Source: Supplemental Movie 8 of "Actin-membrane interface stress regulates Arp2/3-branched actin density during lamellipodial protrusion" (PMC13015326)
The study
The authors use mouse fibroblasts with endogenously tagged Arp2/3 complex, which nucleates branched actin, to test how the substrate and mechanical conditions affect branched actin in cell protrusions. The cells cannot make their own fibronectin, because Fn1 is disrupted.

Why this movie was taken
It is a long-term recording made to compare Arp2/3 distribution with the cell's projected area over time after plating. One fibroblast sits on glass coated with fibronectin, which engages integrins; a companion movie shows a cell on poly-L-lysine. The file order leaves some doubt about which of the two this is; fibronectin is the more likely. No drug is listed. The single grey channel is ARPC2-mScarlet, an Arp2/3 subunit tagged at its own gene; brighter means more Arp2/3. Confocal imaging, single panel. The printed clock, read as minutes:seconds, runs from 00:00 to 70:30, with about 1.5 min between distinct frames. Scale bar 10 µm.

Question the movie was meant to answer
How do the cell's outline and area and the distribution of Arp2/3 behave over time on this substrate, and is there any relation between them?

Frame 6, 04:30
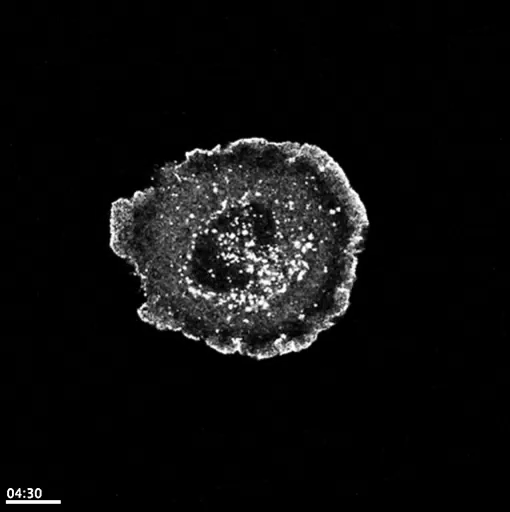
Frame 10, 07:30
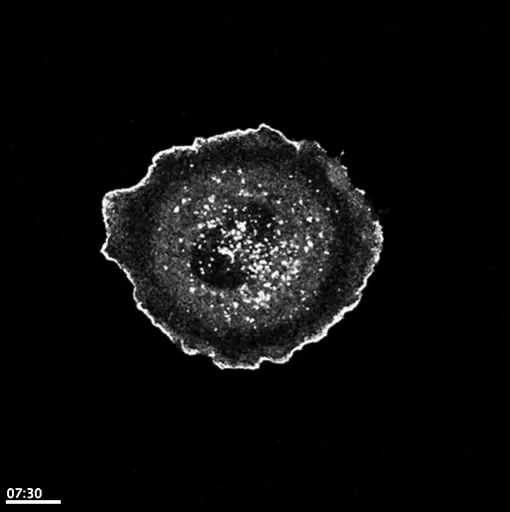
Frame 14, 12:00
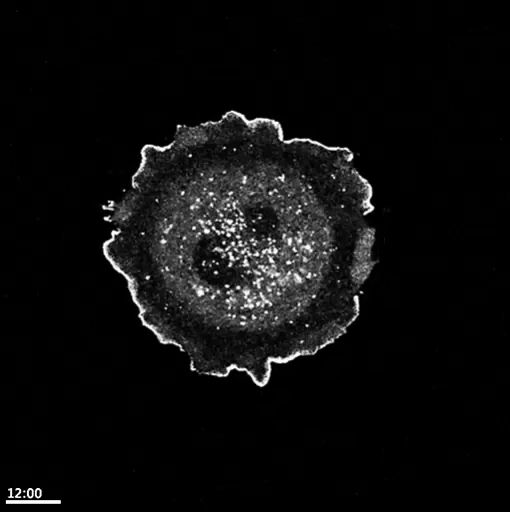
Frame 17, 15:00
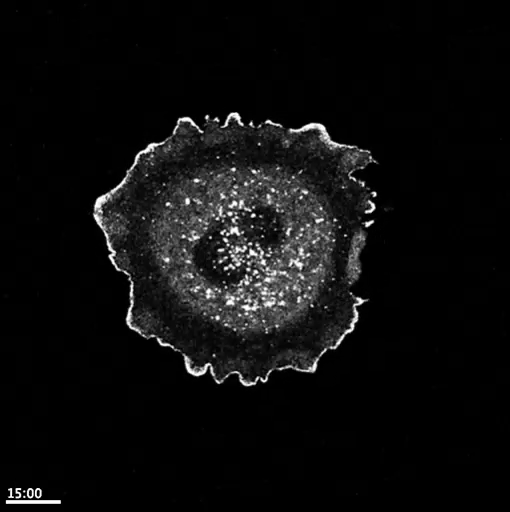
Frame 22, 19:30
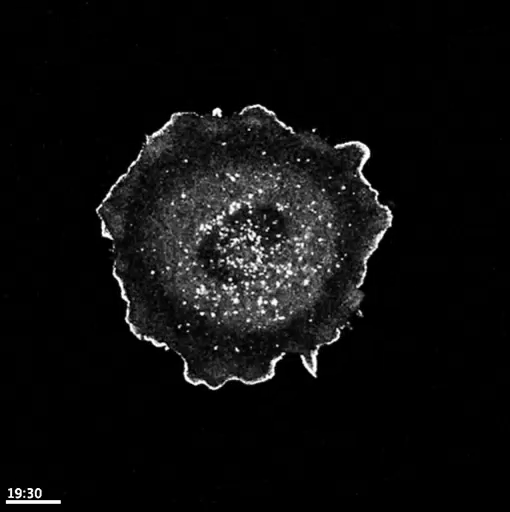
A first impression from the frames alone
A few edge sites keep their position for tens of minutes while the Arp2/3 rim on them is repeatedly lost and rebuilt. Seen: the isolated left lobe of 04:30 lies close to where a left point recurs at 07:30, 12:00-13:30, 27:00, 43:30 and 48:00-70:30. The right tip recurs in nearly the same place from 18:00 until it fails around 60:00, then returns by 66:00. The upper-left corner stays within a few micrometres from about 34:30 to 70:30, even after losing its rim and collapsing to a strand at 52:30-55:30. Inference: Arp2/3 assembly is short-lived, but the cell remembers where to restart it. Long-lived adhesions, a fixed patch of ligand or matrix, or a persistent actin bundle could hold that memory. The notes treat spikes as separate seeds and do not recognise the same sites over the whole hour.

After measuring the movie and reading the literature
Cell corners outlast their flickering Arp2/3 edge
In one fibroblast spreading on fibronectin, five corners of the outline keep nearly the same bearing for most of an hour while the bright Arp2/3 band along them is lost and rebuilt within minutes; lasting adhesion to the surface is the likely but untested reason.

A fibroblast settling on fibronectin spreads as a rough disc and becomes a polygon. The first reader noticed that some corners stay put although their bright Arp2/3 edge is lost. In this one cell the pixels bear that out; the cause is untested, because the movie has no adhesion or F-actin channel.

After removing repeated frames, 48 images 1.5 min apart remain. From 15 min on, six corners were found in 33-38 of 38 images, with an angular spread of 1.6-3.1 degrees. Counting only prominent peaks, five of the six exceed anything produced by turning each frame at random; the sixth, at lower right, does not. Sites also differ in age: the left corner is present from the first minutes, while the right tip is a low bulge until about 33 min and then drifts by several degrees.

The outline and the rim forget at different rates. Outline shape still correlates at 0.48 after 30 min, though by 45 min it is barely above chance (0.37 against 0.33); rim intensity is down to 0.05 by 4.5 min. The corners lost their rim 18 times and regained it 18 times. The rest of the edge loses rim just as often, so corners are not special for Arp2/3 turnover. They are places where the edge stays out.

Does the cell "remember" them? Of three retractions inspected closely, the upper-left left a strand and the other two a diffuse patch. Several corners nearly flattened before regrowing, and the right tip went undetected for one frame and regrew to 30 rather than 33 um. No complete erasure followed by re-creation is shown, so a stored instruction to restart is not shown either.

The likeliest explanation is mechanical: adhesions and actin bundles pin the corners while lamellipodia come and go. One cell of the paper supports this by eye: on poly-lysine in thickened medium, paxillin-rich fingers persist while their Arp2/3 rim switches off and on. Against a fibronectin-specific cause, outline sites also persist on plain poly-lysine for 30 min, though not 40, and with blebbistatin, where the rim too lasts longer. A migrating cell on fibronectin showed no clear fixed sites. Plain geometry, a large lobe that only partly retracts, remains a serious rival.

The paper averages the whole perimeter and, in the passages read, does not discuss fixed sites. Its Figure 3A shows this cell and, by eye, a star shape with most of the same corners but no evident right tip. Lasting adhesions beside cycling lamellipodia are published, as is adhesive shape memory after mitosis. What is left is the separation of the two time scales with endogenous Arp2/3 in one cell: a new case of a known kind.

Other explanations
1. Geometric persistence: a 5-10 um lobe that retracts about 3 um remains a lobe, with no active anchor. Predicts outline memory longer than rim memory, as seen, and also fits PLL. Against: near-flattened corners re-form at the same bearing (38, 213 and 12 deg). About 18%.
2. Patch of ligand or matrix under the tip. No image of the coat. Cells lack Fn1 but medium has 10% serum. Persistence on PLL argues that a fibronectin patch is not required in general; it does not exclude one here. About 5%.
3. Cell memory with no surviving local structure. Needs a fully erased site that re-forms; nearest is the right tip at 63:00, one undetected frame after a diffuse patch. About 8%.
4. Artefact. Repeats removed, rotation null exceeded, slow bleaching divided out per frame, few saturated pixels. Stage drift was not corrected with fixed specks, but drift would blur rather than create fixed bearings. Rim loss may partly be ruffling or lifting out of the confocal plane, since diffuse signal often appears behind it; this changes what loss means, not site persistence. About 4%.

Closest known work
Nearest, opened: PMC4167701 (Hu 2014, passages). Spreading fibroblasts on fibronectin; filopodia-shaft beta3-integrin adhesions mature, and connect to circumferential stress fibres, where the lamellipodium cycles (protrusion about 38 s, retraction about 28 s, 1.2-1.3 um). Same: lasting adhesion beside short-lived lamellipodium. Left as new: a perimeter map of endogenous Arp2/3 and outline in one cell over 70 min, giving separate decay times.
PMC7614879 (Ganguli 2023, opened, passages): retraction fibres and persisting adhesions as physical memory guiding re-spreading after mitosis. Same idea; differs in mitosis and no Arp2/3.
PMC3914813 (not opened; search abstract): lamellipodia that repeatedly appear and retract, also travelling along the perimeter.
PMC7407199 (not opened; search abstract): WAVE complex balances protrusion and adhesion.
PMC13015326 (source, opened).

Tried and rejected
Rejected: chance recurrence, for five of six sites (random-rotation null); duplicate frames inflating persistence; corners as preferred sites of rim loss (3.0 against 4.0 episodes); fibronectin as a requirement for outline persistence of 20-30 min (media-7, media-10). Not upheld: 322 deg as a site beyond chance for prominent peaks; a full hour at constant strength for every site. Noted, not tested: a dark V in the rim map at about 43-62 min suggests rim loss spreading sideways around the edge over the sites. Not done: adhesion imaging (no data), drift correction with specks, a second spreading cell on fibronectin, media-9 and 11-13.

